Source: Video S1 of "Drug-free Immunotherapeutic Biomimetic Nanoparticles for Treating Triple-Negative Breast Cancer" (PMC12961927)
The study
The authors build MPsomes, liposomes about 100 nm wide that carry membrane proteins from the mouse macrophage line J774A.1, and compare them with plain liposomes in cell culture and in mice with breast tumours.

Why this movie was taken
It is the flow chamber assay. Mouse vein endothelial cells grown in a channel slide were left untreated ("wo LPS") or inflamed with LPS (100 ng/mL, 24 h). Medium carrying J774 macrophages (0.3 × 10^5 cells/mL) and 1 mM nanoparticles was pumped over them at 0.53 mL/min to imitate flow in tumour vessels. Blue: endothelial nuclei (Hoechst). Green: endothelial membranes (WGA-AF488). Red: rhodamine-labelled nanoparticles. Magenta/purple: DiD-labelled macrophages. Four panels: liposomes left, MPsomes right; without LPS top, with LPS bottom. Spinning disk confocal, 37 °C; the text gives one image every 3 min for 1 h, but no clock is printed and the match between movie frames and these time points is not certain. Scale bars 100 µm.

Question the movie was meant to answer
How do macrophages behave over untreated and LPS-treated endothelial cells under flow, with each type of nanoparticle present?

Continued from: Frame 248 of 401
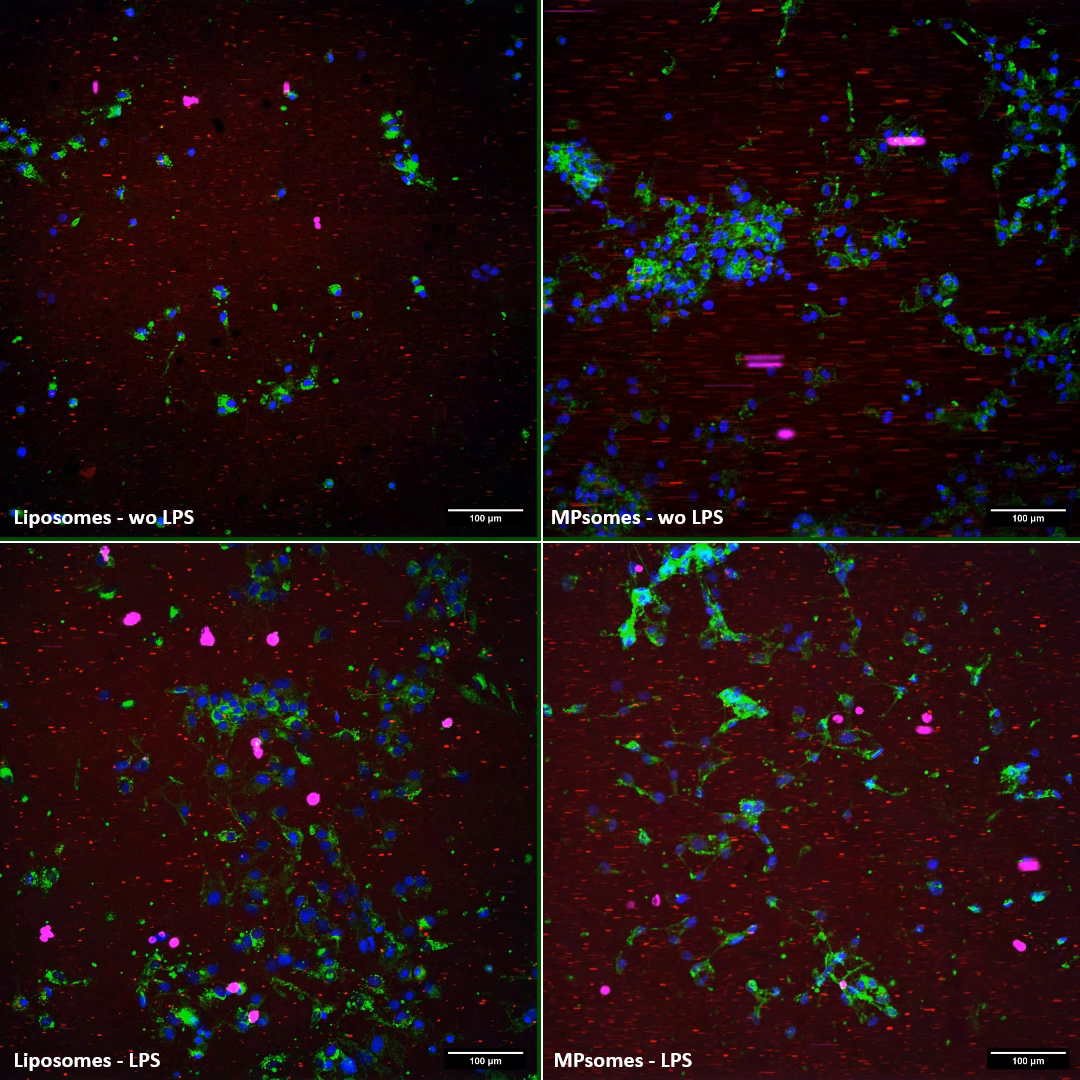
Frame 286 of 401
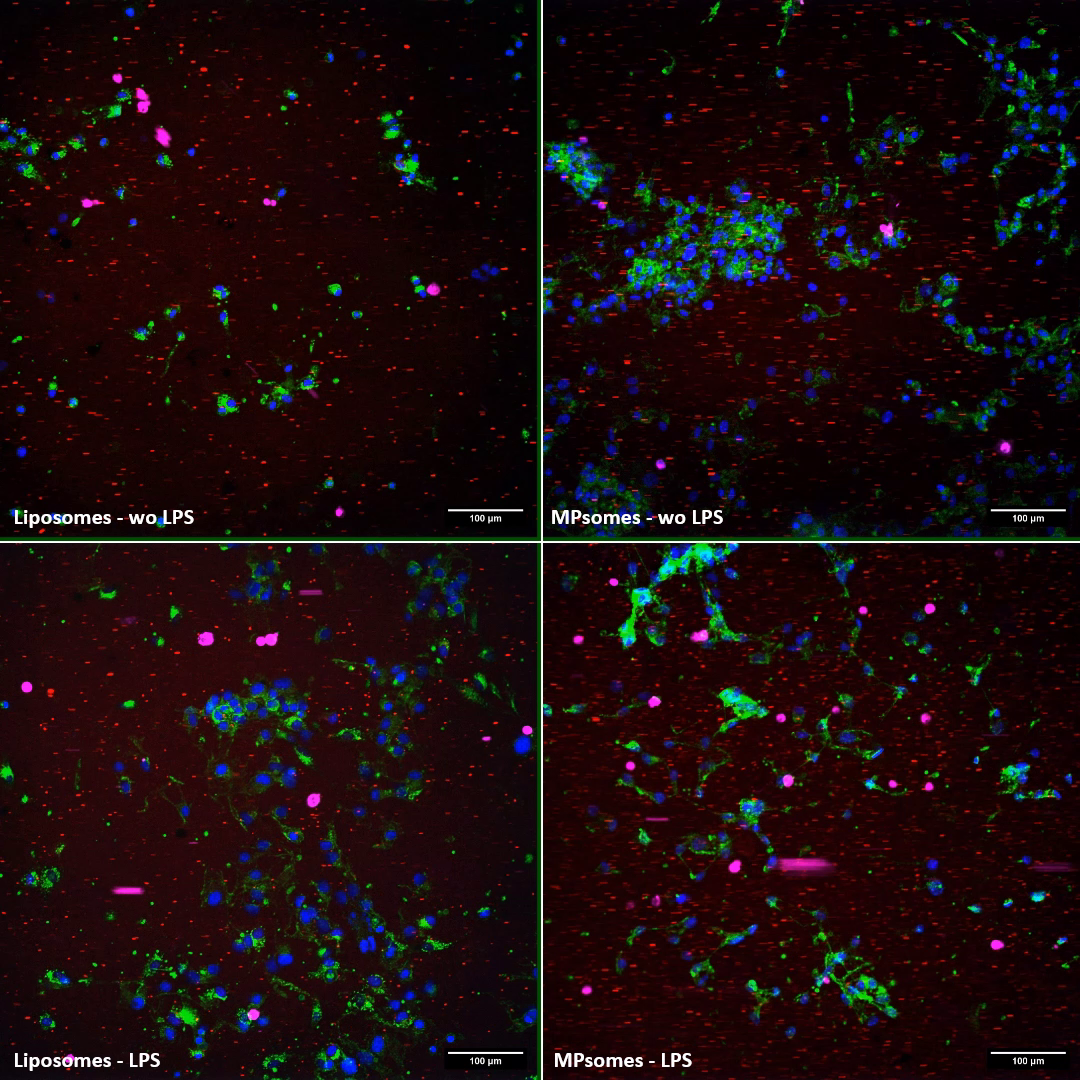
LPS-treated endothelium with MPsomes now accumulates macrophages, and many resist shear: compact DiD-labelled cells rise from about ten to nearly twenty. About eight keep their sites from the middle of the interval, including cells beside strands. Others move 10 to 45 µm in one step, all the same way along the flow axis, and several can be followed through successive images on the same line, so replacement is an unlikely explanation for most. Leukocytes rolling on P-selectin in a flow chamber average about 1.6 µm/s (PMC3102115), which would carry a cell far beyond these shifts between images. The cells therefore probably crawl on integrins, or creep and stop repeatedly, next to firmly arrested neighbours; whether they go with or against the flow is not shown. MPsomes need not prevent capture or holding, which weakens my interference idea; uneven macrophage supply may explain the earlier scarcity.

With liposomes and LPS, the long-held macrophages first stay, then more than half go, leaving about four at their old sites, one with a new neighbour. Even prolonged anchorage was thus not permanent. Particle dashes are not clearly longer, so a brief surge, collision or active release is possible.

Without LPS, the five macrophages with MPsomes are back at their frame 1 sites with the same outlines, either still anchored or shown by a repeated exposure. The liposome channel shows other cells, none at the last sites.

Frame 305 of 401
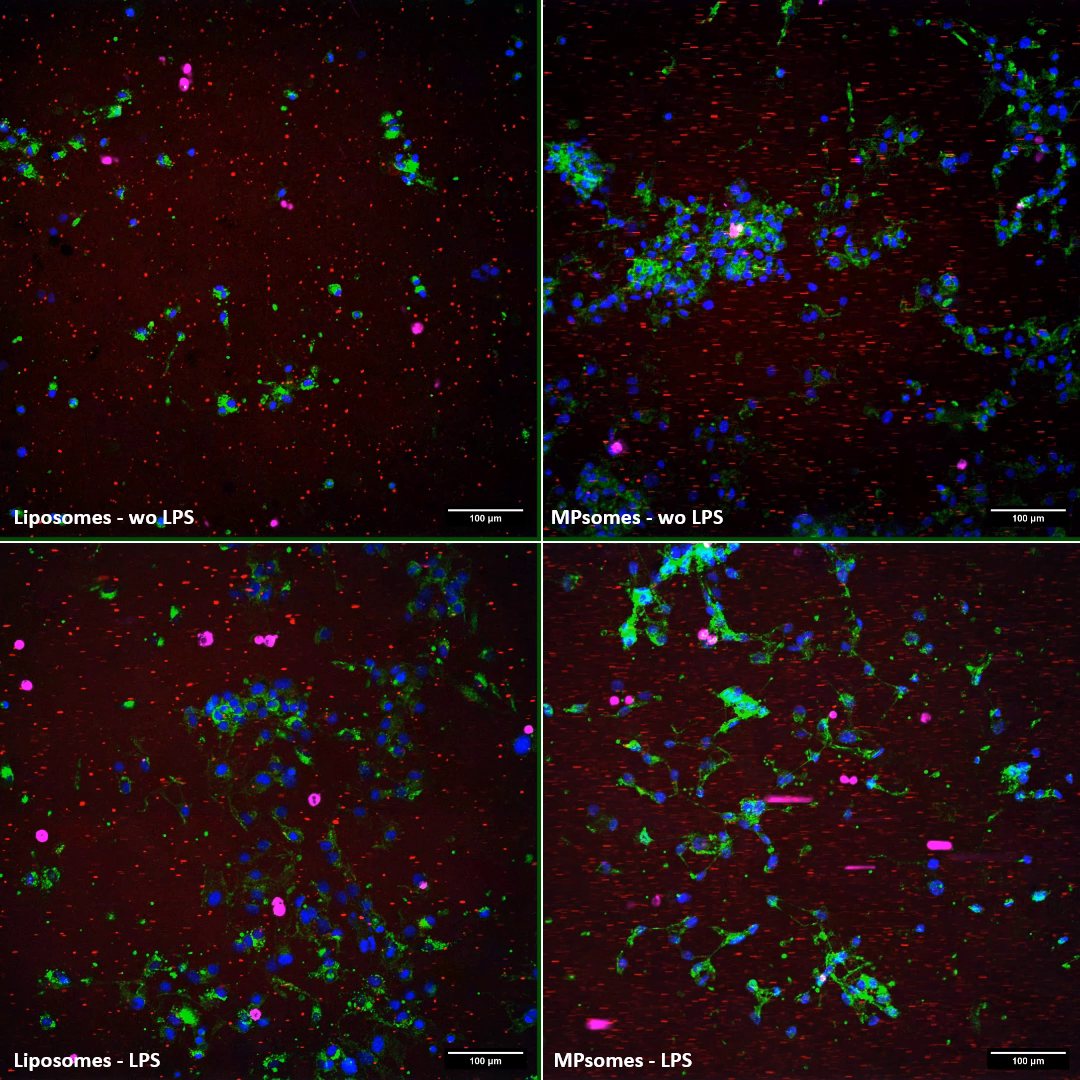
On LPS-treated endothelium, part of the accumulation with MPsomes proves weakly bound. Nearly twenty compact DiD-labelled macrophages fall to about nine in one step, while others streak past. About five hold at or near their old sites, mostly beside strands or clusters. Two new close pairs lie in gaps, perhaps linked by cell-cell contact. With liposomes and LPS, about six of the seven remaining macrophages hold and several join, including a pair among endothelial cells, so the earlier loss did not end firm, probably integrin-based retention.

With MPsomes but no LPS, the macrophages reappear in left-right mirror positions over unflipped endothelium. They probably stayed, so the apparent arrival on the large island is not capture; a reused DiD image is also possible.

In the untreated liposome channel, nearly all DiD-labelled macrophages are at new sites although particles are now round dots. Flow is thus slow during this exposure. Because DiD images in this channel have been out of step with the others, the change cannot be read as detachment.

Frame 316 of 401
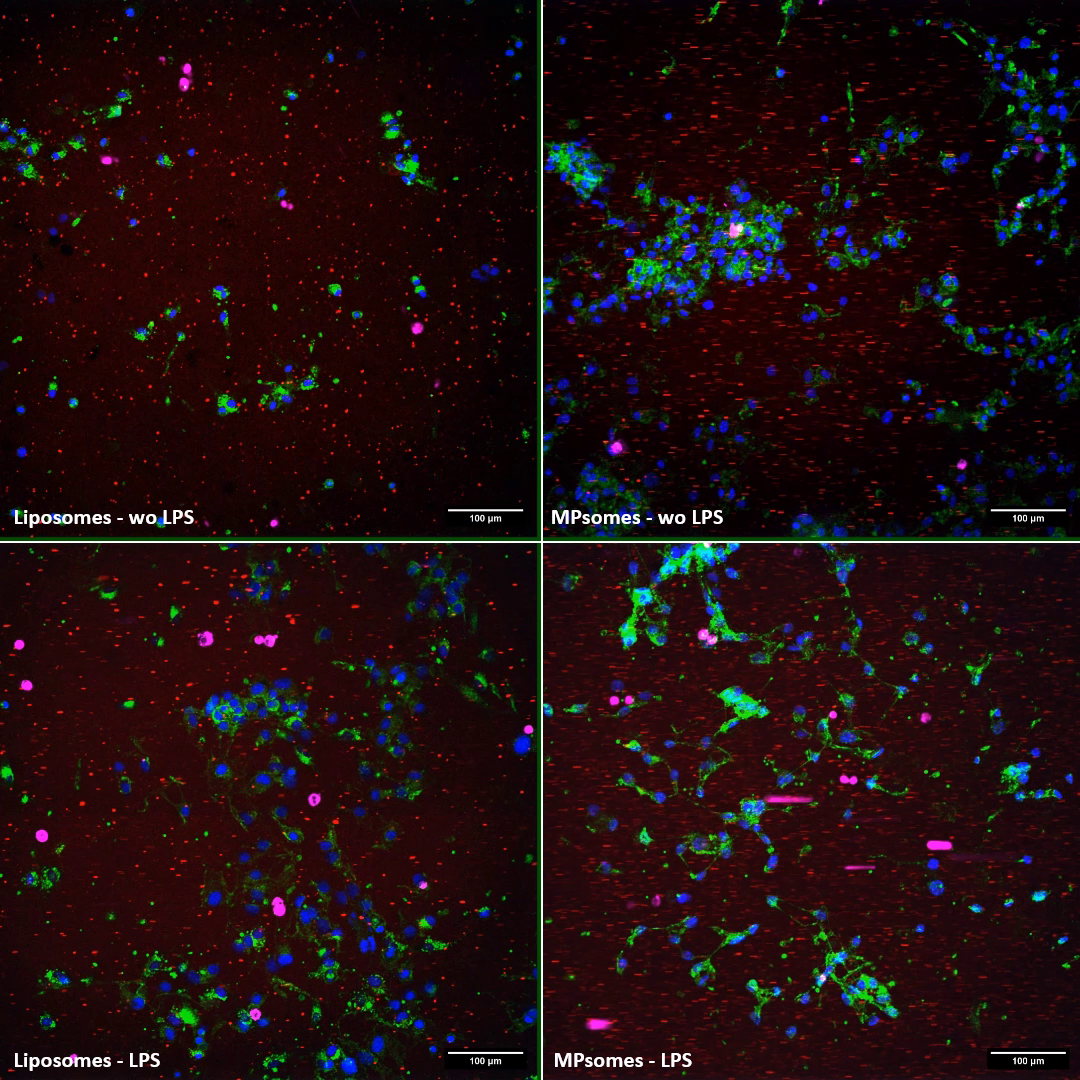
The system has not visibly advanced. Even freely carried nanoparticle dashes and streaked macrophages in the MPsome channel with LPS, which flow should sweep away, sit exactly where they were. All four panels therefore still show the same captured instant, so the unmoved macrophages are no further evidence of adhesion, and the round liposome specks in the untreated channel no further evidence of slow flow.

This hold affects how the earlier steps should be read. Changes have come every 19 movie frames, which divides the hour into the stated 3 min intervals. Flowing macrophages probably cross the field many times in 3 min, and attached ones could bind, roll, crawl or detach unseen. Single displacements may be replacements, but cells that advance along one line over several images, as with MPsomes and LPS, are more likely the same cells, moving at up to about 15 µm/min. Repeated occupation of the same site remains the best sign of firm adhesion, provided the DiD image belongs to that moment and channel.

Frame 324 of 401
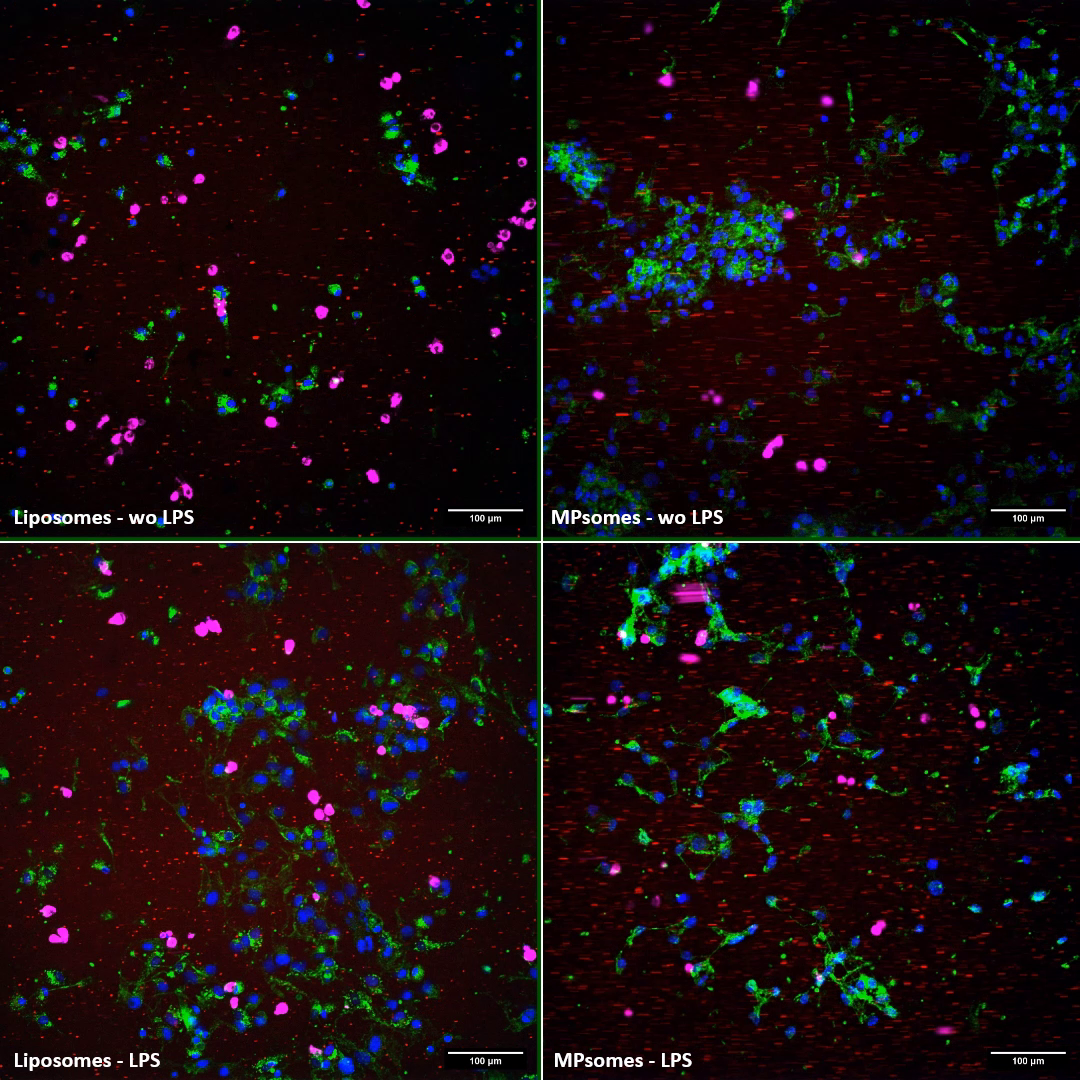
Firm retention continues on LPS-treated endothelium with MPsomes. All eight or nine compact DiD-labelled macrophages keep their sites, including both pairs in the gaps, while the streaked cells are swept away and several others join. That fits integrin anchorage, perhaps reinforced by cell-cell contact, and argues that MPsomes do not prevent holding.

With liposomes and LPS, macrophages appear to rise from ten to 23, but every one lies at its frame 58 site with the same outline. This is the frame 58 DiD exposure again, so it shows neither new capture nor loss since the last image. Particle dashes have shrunk almost to dots, so flow is slower during this exposure. Extra Hoechst- and WGA-labelled cells do appear between stable clusters, too far for crawling in minutes; they probably resettled or came into focus.

Without LPS, the DiD image with MPsomes repeats, in the same orientation, the macrophages of the LPS-treated liposome channel from frame 96, so it shows nothing about this endothelium. The liposome channel shows another crowd of about 35, largely on bare substrate. It matches no earlier image, but after such mix-ups it cannot be counted as a capture pulse.

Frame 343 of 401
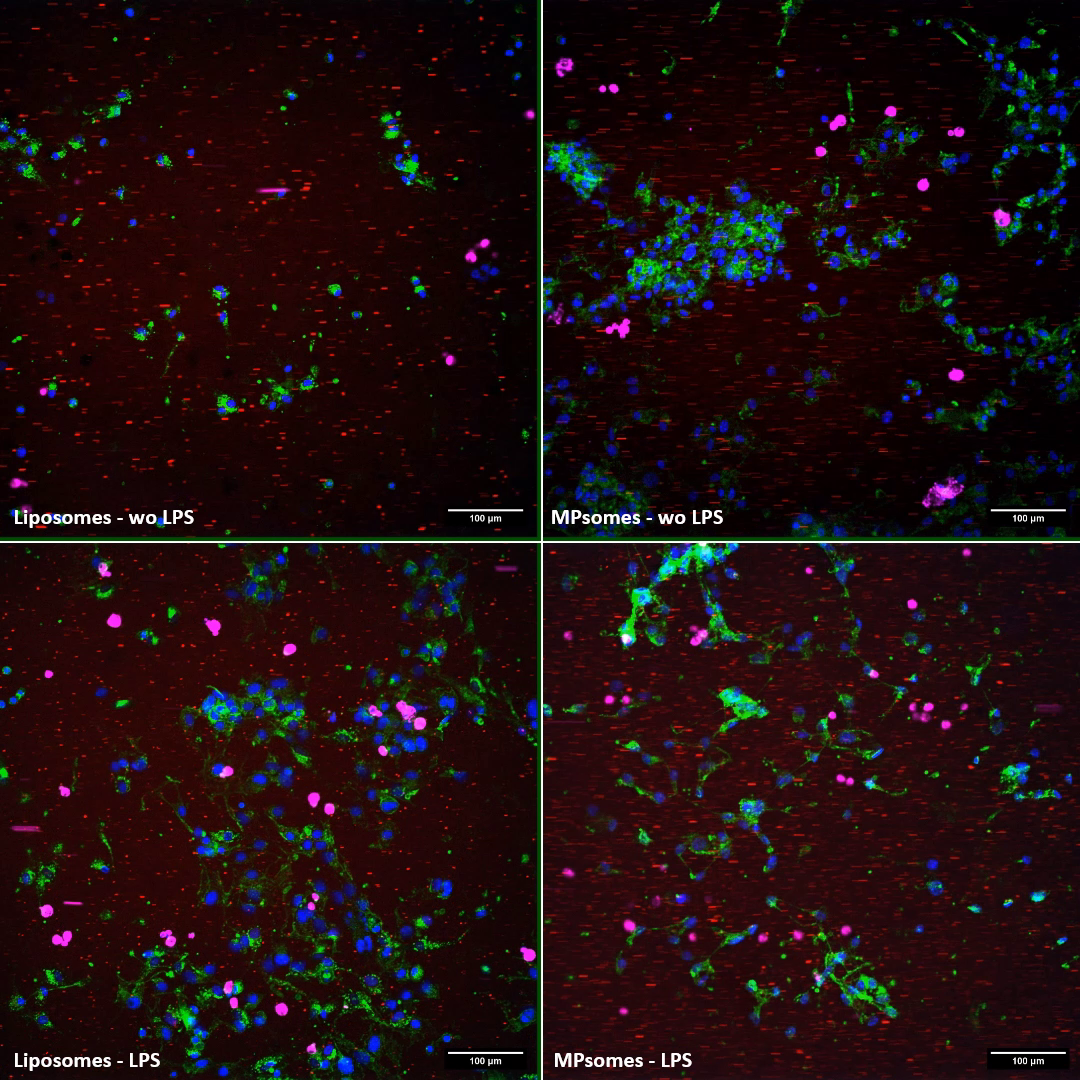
Macrophages on LPS-treated endothelium with MPsomes hold firmly. Both close pairs and the cells beside strands keep their sites, and about ten others appear, several near one another in a gap. A few shift 10 to 45 µm, again the same way along the flow axis, which fits crawling or stop-and-go creeping beside arrested neighbours. MPsomes therefore do not prevent lasting attachment; integrin bonds, perhaps helped by cell-cell contact, probably resist shear.

With liposomes and LPS, about 21 of 23 macrophages match the last image, but their positions and outlines are those of frame 39. The DiD image is therefore from around that earlier time, stepping backward from frame 58. The match confirms the retention already seen between those times and adds nothing about the present. The extra endothelial cells persist in the other channels, which supports resettling but does not exclude a focus change.

Without LPS, the crowd in the liposome channel is absent, with no match in any orientation. With MPsomes, a new set of macrophages and a granular DiD-labelled mass about 50 µm wide, probably clumped or damaged cells, appears. As the previous image belonged to another channel, neither loss nor arrival can be inferred. Uneven endothelial coverage still confounds the LPS comparison.

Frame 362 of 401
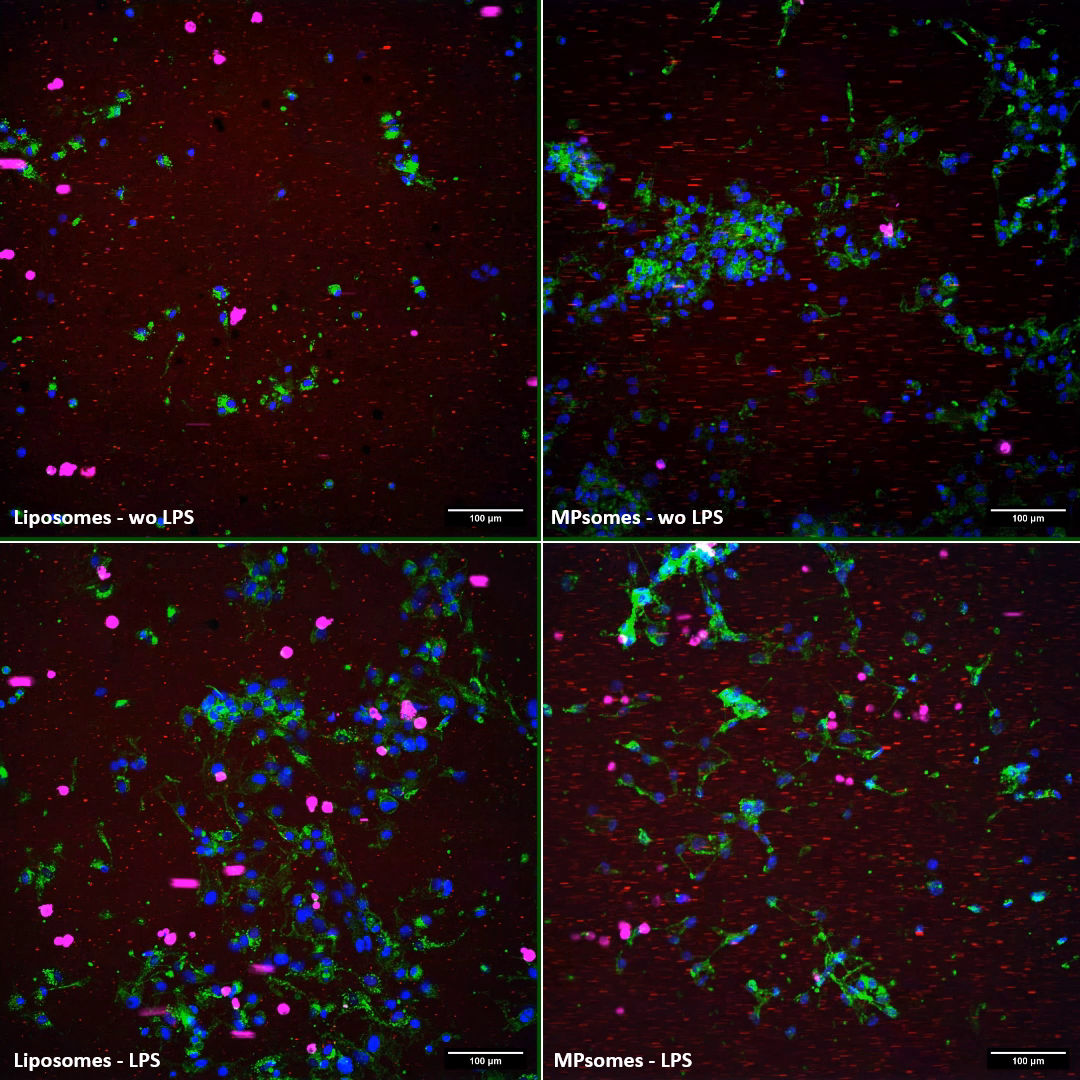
Macrophages with MPsomes on LPS-treated endothelium keep their hold. All eight compact DiD-labelled cells seen at frame 305, including both close pairs and cells beside strands, are still within about 12 µm of their sites some 9 min later. Others sit about 5 to 30 µm from old sites, nearly all shifted the same way along the flow axis, as at frame 286. Such repeated one-way steps are too consistent for random replacement and too slow for ordinary selectin rolling, so they probably reflect crawling or stop-and-go creeping. The group in the gap has spread and rearranged, and several cells along a lower strand are gone.

With liposomes and LPS, the compact macrophages occupy the sites of frame 20, including the group on the endothelial cluster, while the streaked cells differ. The DiD image is again from an early time, one step further back, so it cannot strengthen the case for late anchorage.

Without LPS, about nine cells in the liposome channel are at their frame 229 sites, including the row of three, and with MPsomes the five bodies of frame 1 are back with the same outlines. These cells probably stayed attached, unless early exposures were reused; the granular mass belongs to the previous, unrelated set.

